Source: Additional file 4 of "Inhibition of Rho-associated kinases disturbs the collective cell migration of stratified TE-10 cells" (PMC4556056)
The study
The authors grow TE-10 cells, a line from a human esophageal squamous cell carcinoma, at high density in a silicone stencil on glass so that they pile up into a stratified sheet. They scrape away about half of the sheet with a slide glass, film the remaining part, and test what ROCK inhibitors and siRNAs against ROCKs or RhoA do.

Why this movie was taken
It is a control, with vehicle only and no inhibitor. It is a single-panel, greyscale phase-contrast movie with no fluorescent marker; separate files show control nuclei with H2B-GFP. Fine lines were marked on the glass as fixed references for observation. According to the methods, images were taken every 15 or 30 min for 48 h, starting 24 h after wounding, at 37 °C and 5 % CO2; which interval was used here is not stated. No clock or scale bar is visible in the frames supplied.

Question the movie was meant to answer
How do the cells at the wound edge and those behind it behave over time in an untreated sheet, and do they keep contact with their neighbours?

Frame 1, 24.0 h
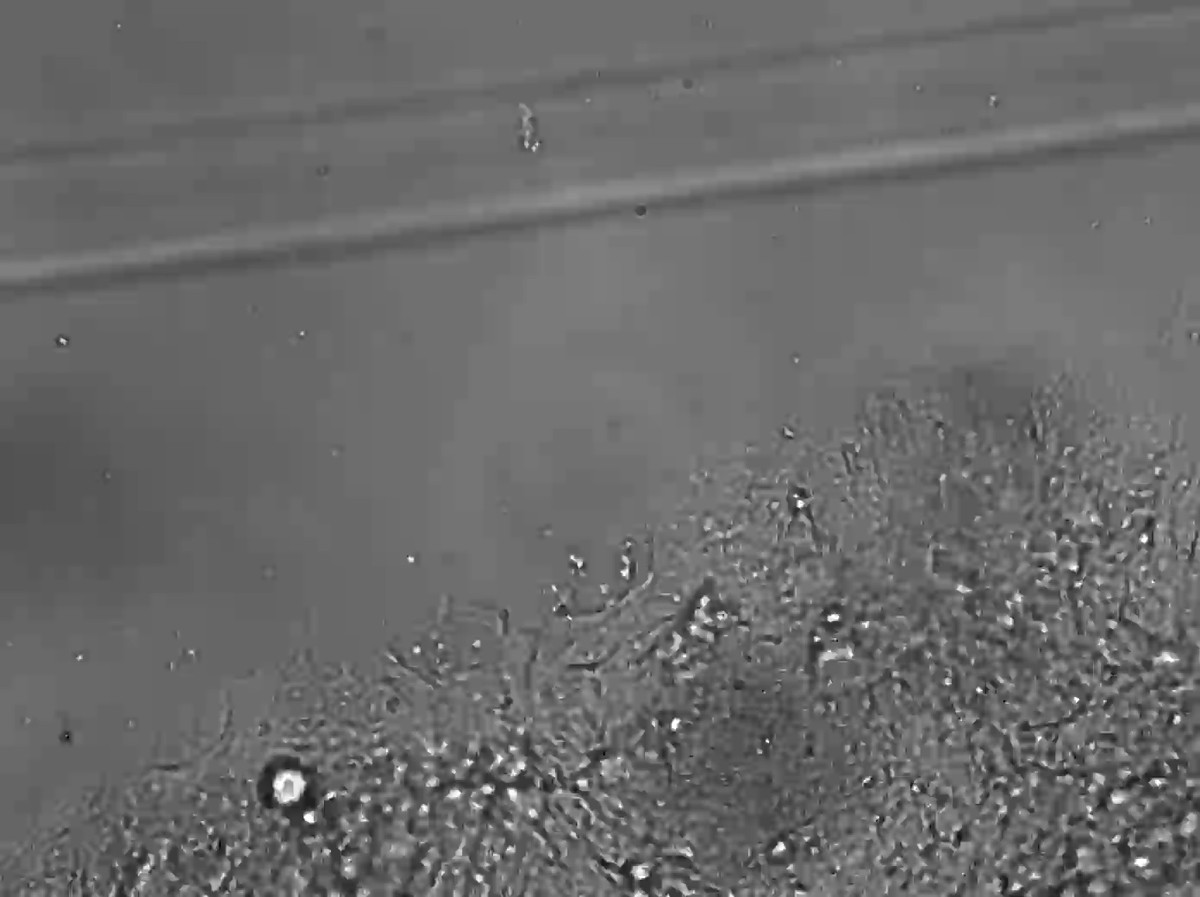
The TE-10 sheet is a stratified epithelium of squamous carcinoma cells, with a basal layer gripping the glass and more cells piled on top. In epithelia generally, cadherin junctions tie neighbours to one another and to their actin cables, while integrin adhesions and Rac-driven actin polymerisation let edge cells push out lamellipodia. RhoA, acting through ROCK, activates myosin II, which contracts the cell, retracts its rear and tensions the junctions. Scraping removes neighbours from one side, so the margin gains free space to move into. With ROCK left active, this control asks whether cells advance as a connected sheet, and whether those behind follow or are simply left piled up.

A day after wounding, the margin is already uneven, with broad lobes bulging toward bare glass, so it has probably begun to spread, although the scrape itself could have left it ragged. The outermost cells are thin and flat, giving little phase contrast, and some have drawn-out borders. Behind them the sheet becomes dense and refractile, as expected where cells are rounded and stacked. One very bright, round body near the edge is probably a loosely attached or dying cell; a mitotic cell is less likely at that size. The margin looks continuous, and no clearly spread cells lie alone in the gap, but one frame cannot show movement.

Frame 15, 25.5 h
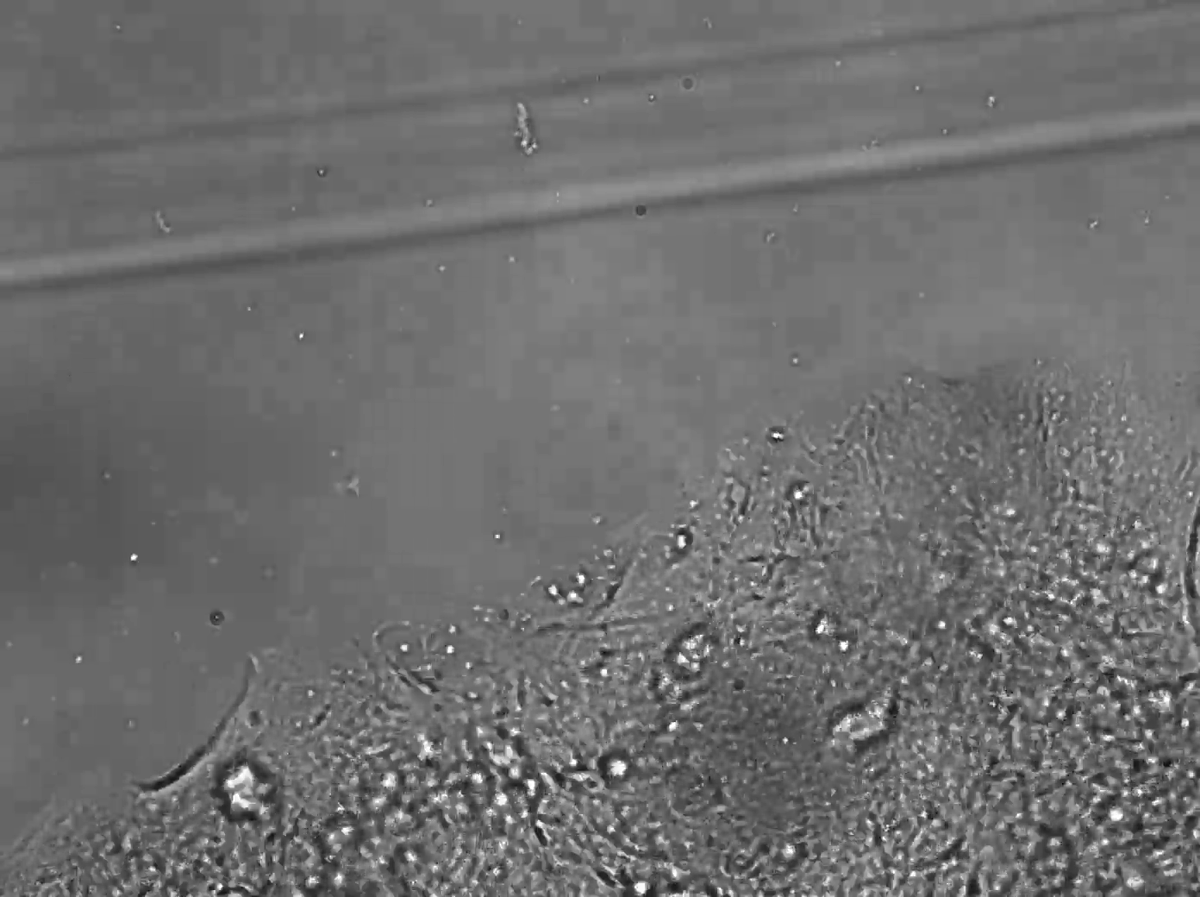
The edge cells are pushing forward in places while still attached to their neighbours. The forward lobe has gained only a thin rim of glass, but one margin cell shows its mechanics clearly. By 24.5 h its free border has become a smooth, inward-curving arc, and by 25.5 h the outer end reaches further into the gap while the inner end stays nearly fixed. In other epithelia, such arcs are contractile actomyosin bundles strung between adhesions, so protrusion is probably drawing the corner outward while ROCK-driven tension holds the span taut. Thickening or better focus could also sharpen the border.

No cell has left the margin. The dense region behind still looks piled up, without clear thinning. A second body behind the front rounds by 24.2 h, and both bright bodies become irregular by 25.5 h. The H2B-GFP movie of this same field shows no condensed mitotic chromatin at the second body and no daughters appear, so a loose or dying cell fits better than division. Each image is held for several frames and true images come 30 min apart, so the stillness from 24.5 to 25.0 h is not a pause.

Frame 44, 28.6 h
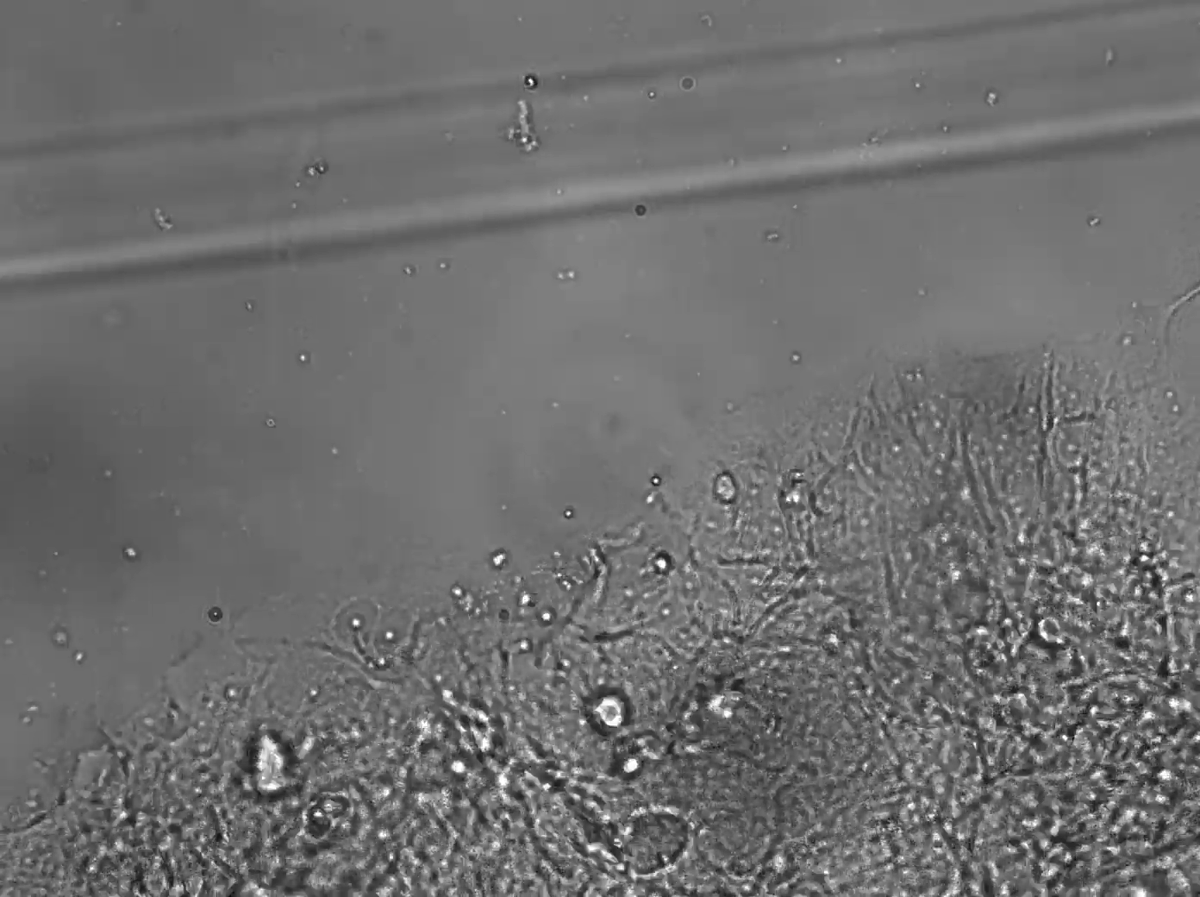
The sheet is evening out its front: the lagging bays advance more than the leading lobe and stay attached on both sides. The taut arc I described vanishes by 26.0 h, and thin, ruffled cell margin has since occupied much of that bay. Probably lamellipodia, driven by Rac and actin, broke through as the border's tension or adhesion gave way, so that contractile edge was short-lived. Beyond the lobe, a second curved border, partly out of view, also moves forward.

The lobe itself gains little glass, but long lines roughly perpendicular to its margin become prominent by 28.6 h, reaching back several cell lengths. They suggest cells stretched along the direction of advance, with pull transmitted through junctions, although folds or focus could contribute.

One bright body appears as two lumps at 26.0 h and is gone by 26.5 h. The matched H2B-GFP movie shows no separating chromatin there, so detachment or break-up fits better than division. A genuine division does occur behind the lobe, where a chromatin plate at 27.6 h has split in two by 28.0 h. The body near the edge stays bright and irregular for hours, favouring a dying or loosely attached cell.

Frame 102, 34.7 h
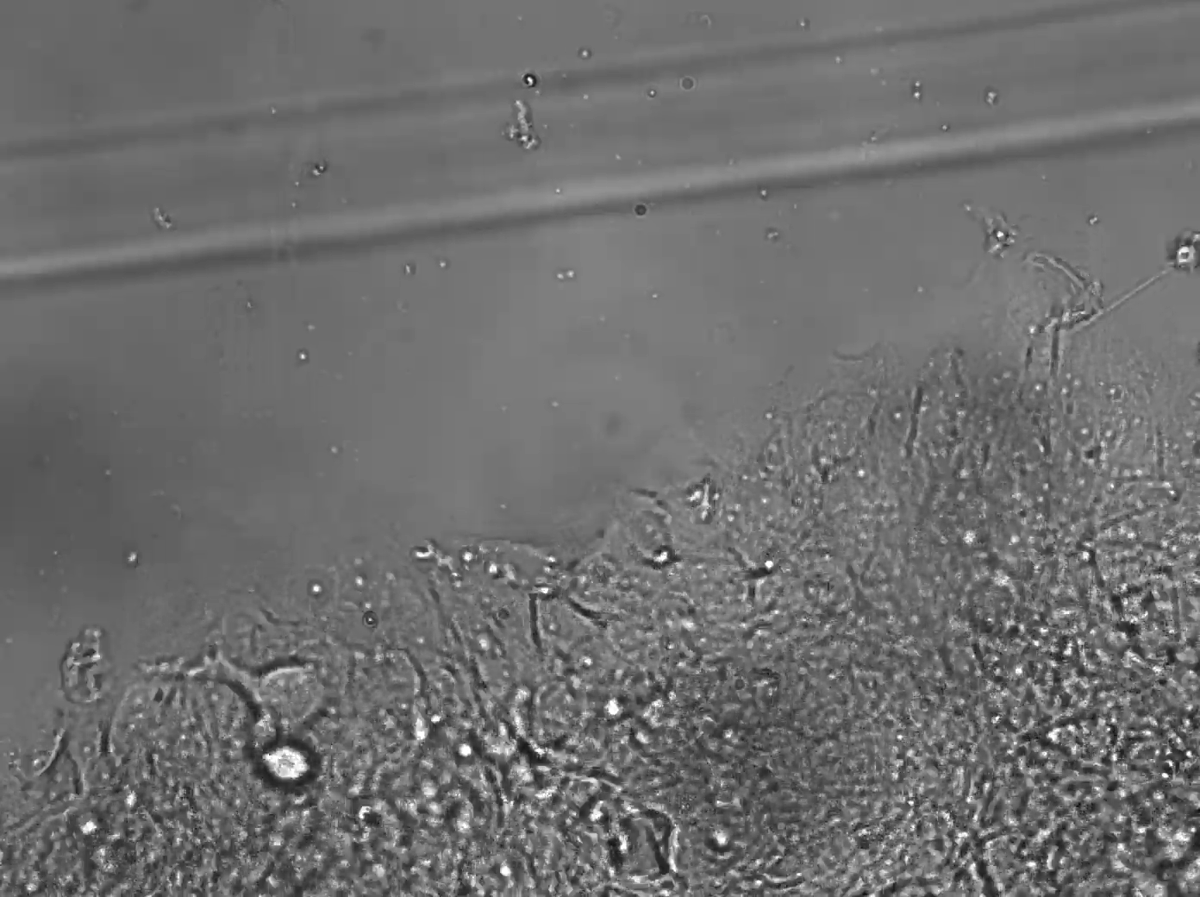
The sheet now advances by push and recoil, still as one continuous front. In the central bay, a thin lamella pushes forward until about 30.6 h, then largely stalls under a smooth, taut border that has pulled back slightly by 34.7 h. Over the lobe, margin cells extend a spike by 32.7 h. In the matched H2B-GFP movie, one large nucleus slides along the margin to the lobe tip and sits ahead of its neighbours from about 31.6 h, as in a leader cell. A bent, branched strand appears whole beside it at 33.1 h, and a straight strand links that to a small round body by 34.7 h. The body has no nuclear signal and similar fibres drift across the glass, so both are probably debris caught by the tip.

At the opposite end, an angular edge buckles into thick folds after 33.6 h. Myosin pulling faster than new adhesions form would explain this and the bay's recoil, though weakened adhesion alone could suffice.

Long lines fade in the lobe but strengthen behind the bay, so traction has probably shifted there. One bright round body becomes two lumps at 29.6 h and is gone by 30.6 h, without condensed chromatin, so detachment or a dying cell fits better than division. The one near the edge persists throughout.

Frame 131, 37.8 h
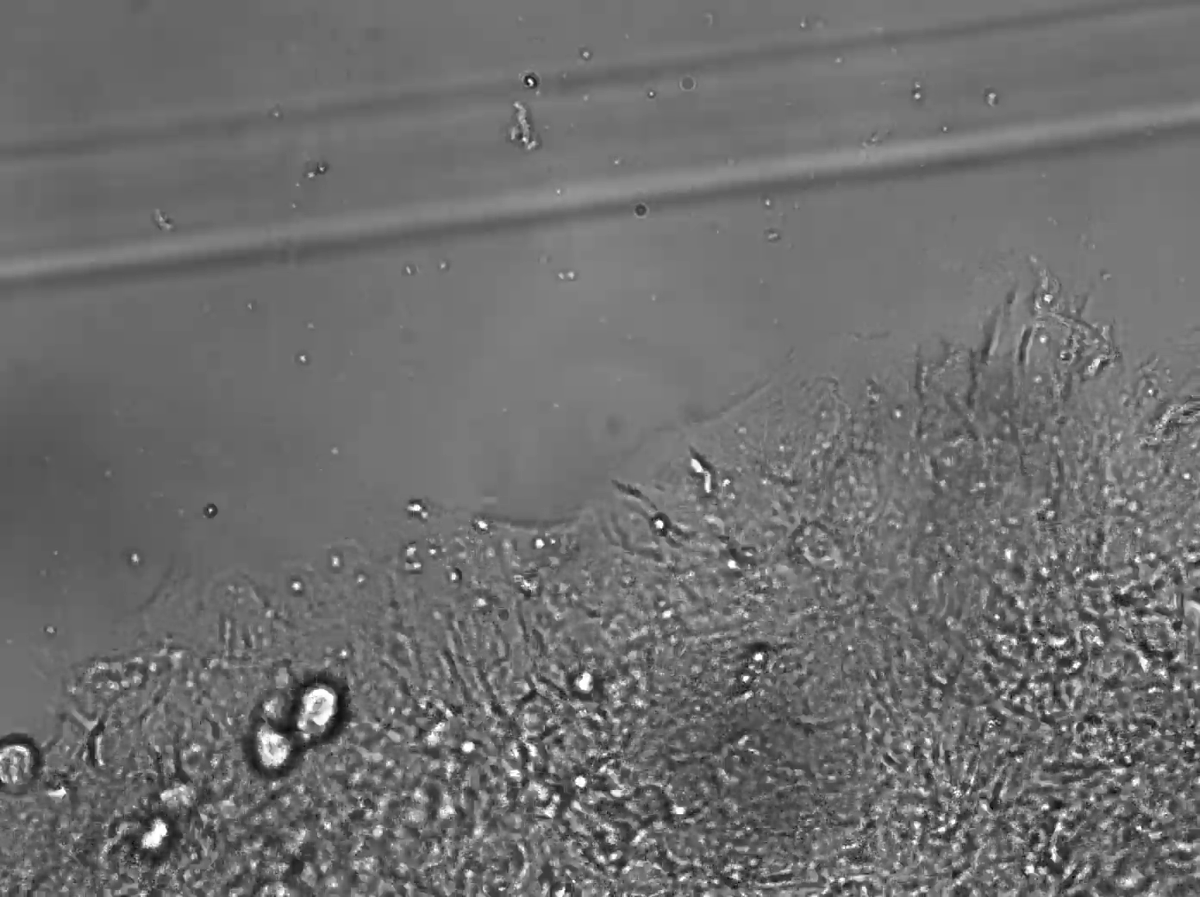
Cells at and just behind the edge enter mitosis while their neighbours keep the front closed. The folded edge near the persistent bright body draws together by 35.2 h, then becomes a large refractile oval by 36.3 h. In the matched H2B-GFP movie its chromatin condenses into a bar from 35.7 to 36.7 h, which supports mitosis, but never separates. By 37.8 h the cell is smaller and irregular over a single chromatin mass, so a failed division or death is likely. RhoA–ROCK–myosin contraction could power the rounding, and the folding I attributed to edge recoil may have been this cell starting to retract. Toward the far end, a second margin cell rounds up by 36.3 h around a chromatin plate, and a neighbour separates its chromosomes by 36.7 h.

Over the lobe, the tip cell reels in its attached fibre, bringing the nucleus-free body to the branched strand by 35.8 h. This suggests rearward actin flow or contraction beneath it. Long lines sharpen at the lobe tip. In the bay, a thin lamella extends by 35.2 h, then a taut arc returns, repeating push and recoil, while the flank beside it gains glass under a smooth border. The main front remains continuous.

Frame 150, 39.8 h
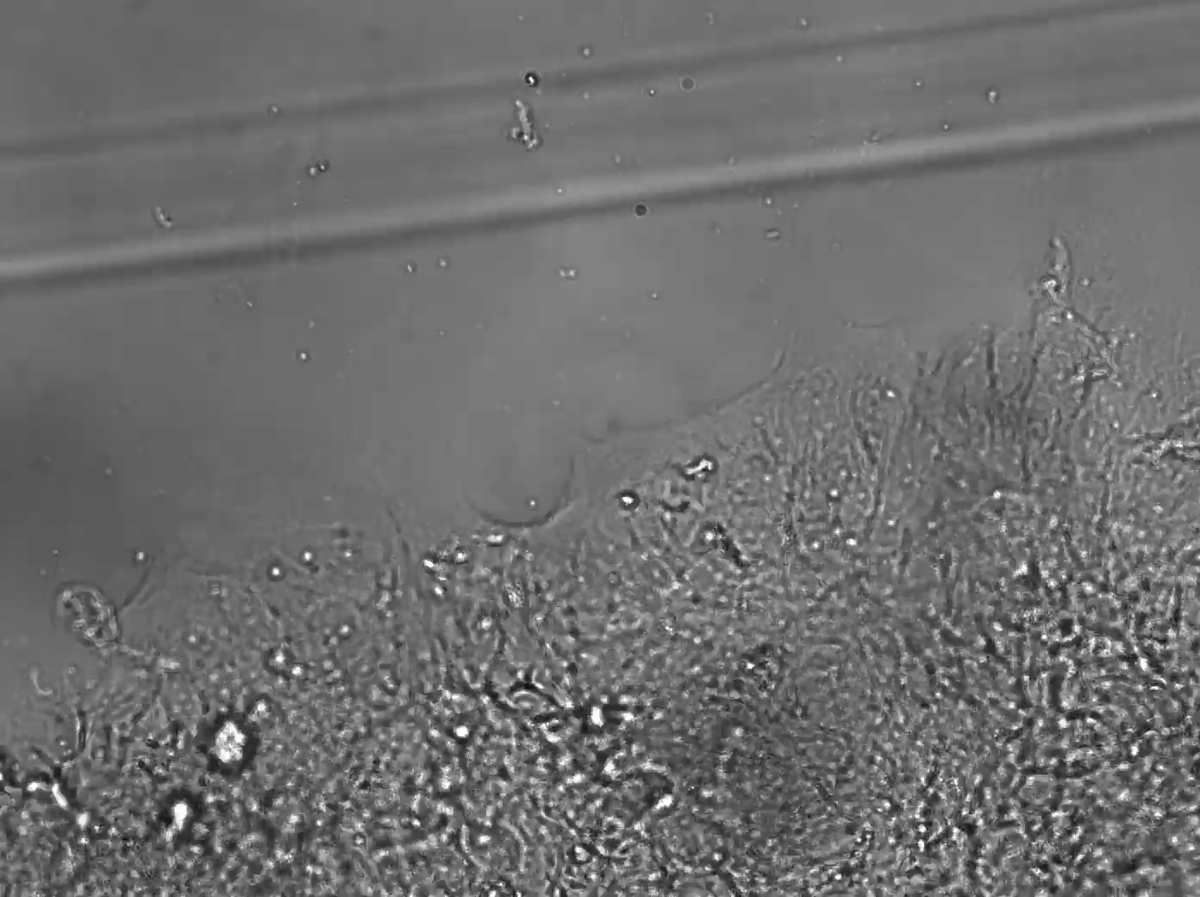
The sheet's flanks now outrun the centre of the bay. The taut border curves more deeply by 38.8 h and becomes U-shaped by 39.5 h, but its base barely moves while the cells on both sides gain glass. Protrusion at the two ends is therefore probably stretching an anchored actomyosin span, so this deepening needs no recoil, unlike the pull-back I described earlier. On the wound-ward side of the bay, a narrow spike forms with a long line running back into the sheet, suggesting traction passed to followers.

In the lobe, a margin cell rounds by 38.4 h, shows two adjoining bodies at 38.8 h and has lost its refractility by 39.5 h. The matched H2B-GFP movie confirms mitosis: a chromatin plate at 38.2 h has split by 38.7 h. The daughters respread without a visible gap in the front. The round cell at the far end separates its chromosomes at about the same time. The pale oval nearby, joined to the margin by a thin strand, has no nuclear signal and drifted in from the glass, so it is debris carried on the edge, not an escaping cell.

Of two touching bright bodies, one collapses into a crescent and disappears by 38.8 h. A single bright chromatin mass remains there, favouring respreading without division, though death remains possible.

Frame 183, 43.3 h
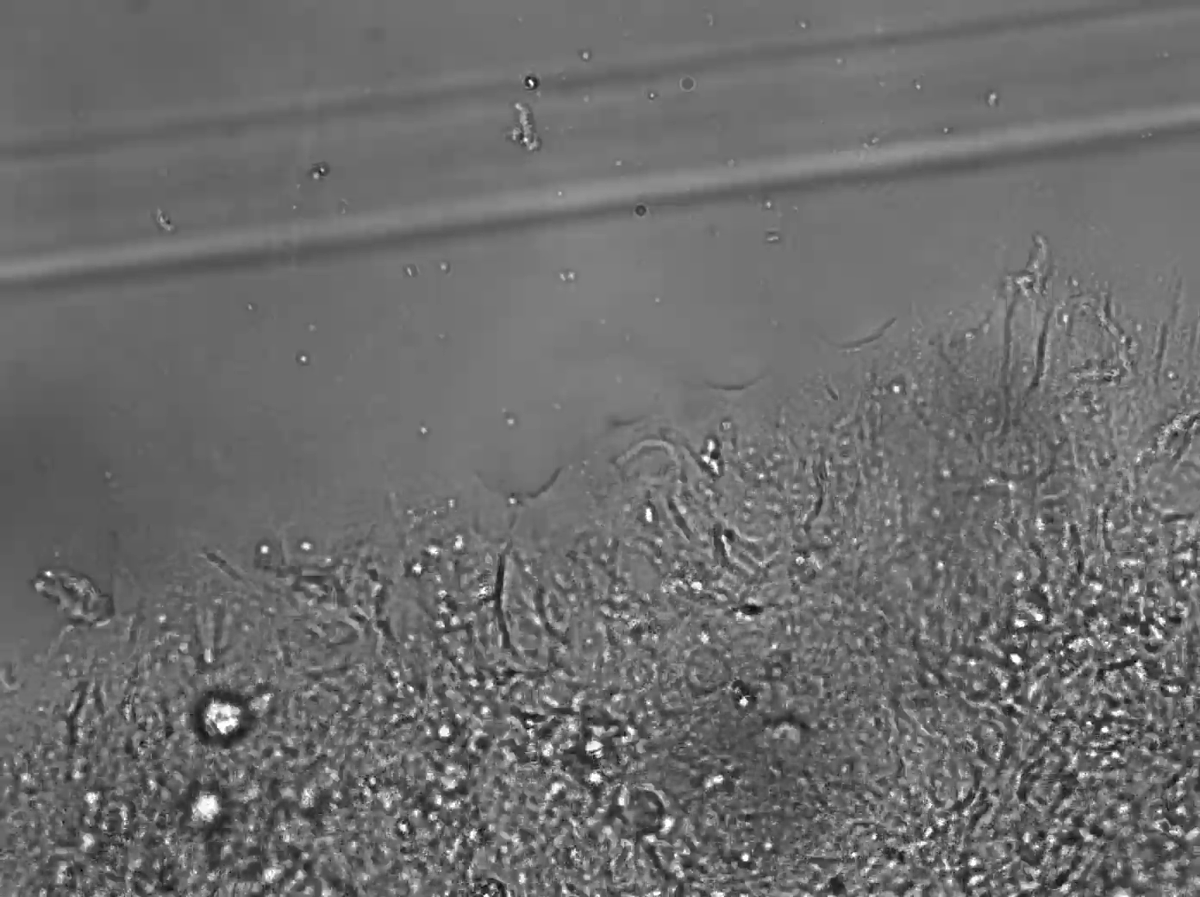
The bay is now closing from its base. The U-shaped border holds to about 41.6 h, then shrinks to a short, shallow arc as thin margin advances around it. By 43.3 h a long dark line runs back into the sheet from near that arc. The anchored span has therefore probably yielded or been overtaken by lamellipodia, with traction reaching cells behind, though a fold could look similar. On the flank toward the lobe, the long smooth border breaks into shorter arcs slightly further out.

A slender strand appears whole on this flank at 41.6 h and curls into a loop by 42.1 h. Like the other drifting fibres it is probably debris, curled by the cells beneath it. The spike on the bay's other side lengthens and is largely gone by 43.3 h.

At the far end, the nucleus-free oval tumbles on the margin as the sheet nears it; no cell has separated there. The lobe tip gains little glass, with long lines trailing behind the captured fibre. The persistent bright body has shifted forward with the surrounding sheet. In the matched H2B-GFP movie, nuclei behind the bay and flank move forward too, and more slowly with depth, while those behind the lobe do not advance.

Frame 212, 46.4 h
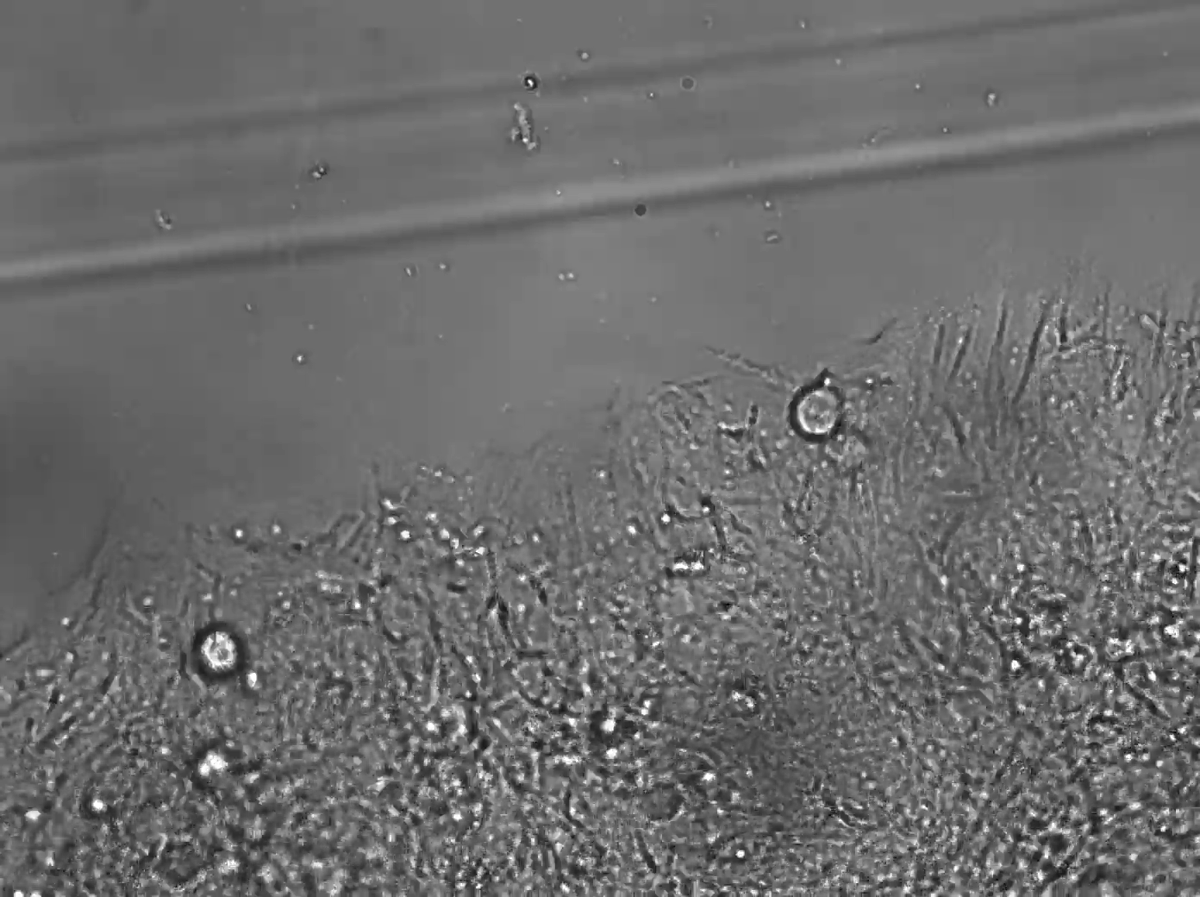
The bay's contractile edge finally gives way to a broad protrusive one. The short arc persists until 45.3 h; by 45.8 h thin lamella with fine lines perpendicular to the margin has replaced it. The long dark line behind it becomes jagged, consistent with lost tension once the pull was shared more widely. Rac-driven protrusion winning over local myosin pull is probable, though unseen.

In the lobe, the captured fibre is drawn back over the cells until it no longer projects at 46.4 h, as rearward surface or actin flow would do. The margin itself has not withdrawn: its nuclei hold or edge forward, and many parallel lines now cross the front, so pulling is probably shared among many margin cells. At the far end, the sheet overruns the nucleus-free oval by 44.3–44.8 h.

Two adjoining round bodies appear near the flank at 45.8 h, but one at 46.4 h. In the matched H2B-GFP movie the persisting body holds a chromatin plate at both times, so it is a mitotic cell. Its neighbour's chromatin is condensed and appears divided by 46.4 h, consistent with another cell finishing mitosis. The persistent bright bodies move forward too, reinforcing that followers advance with the front.

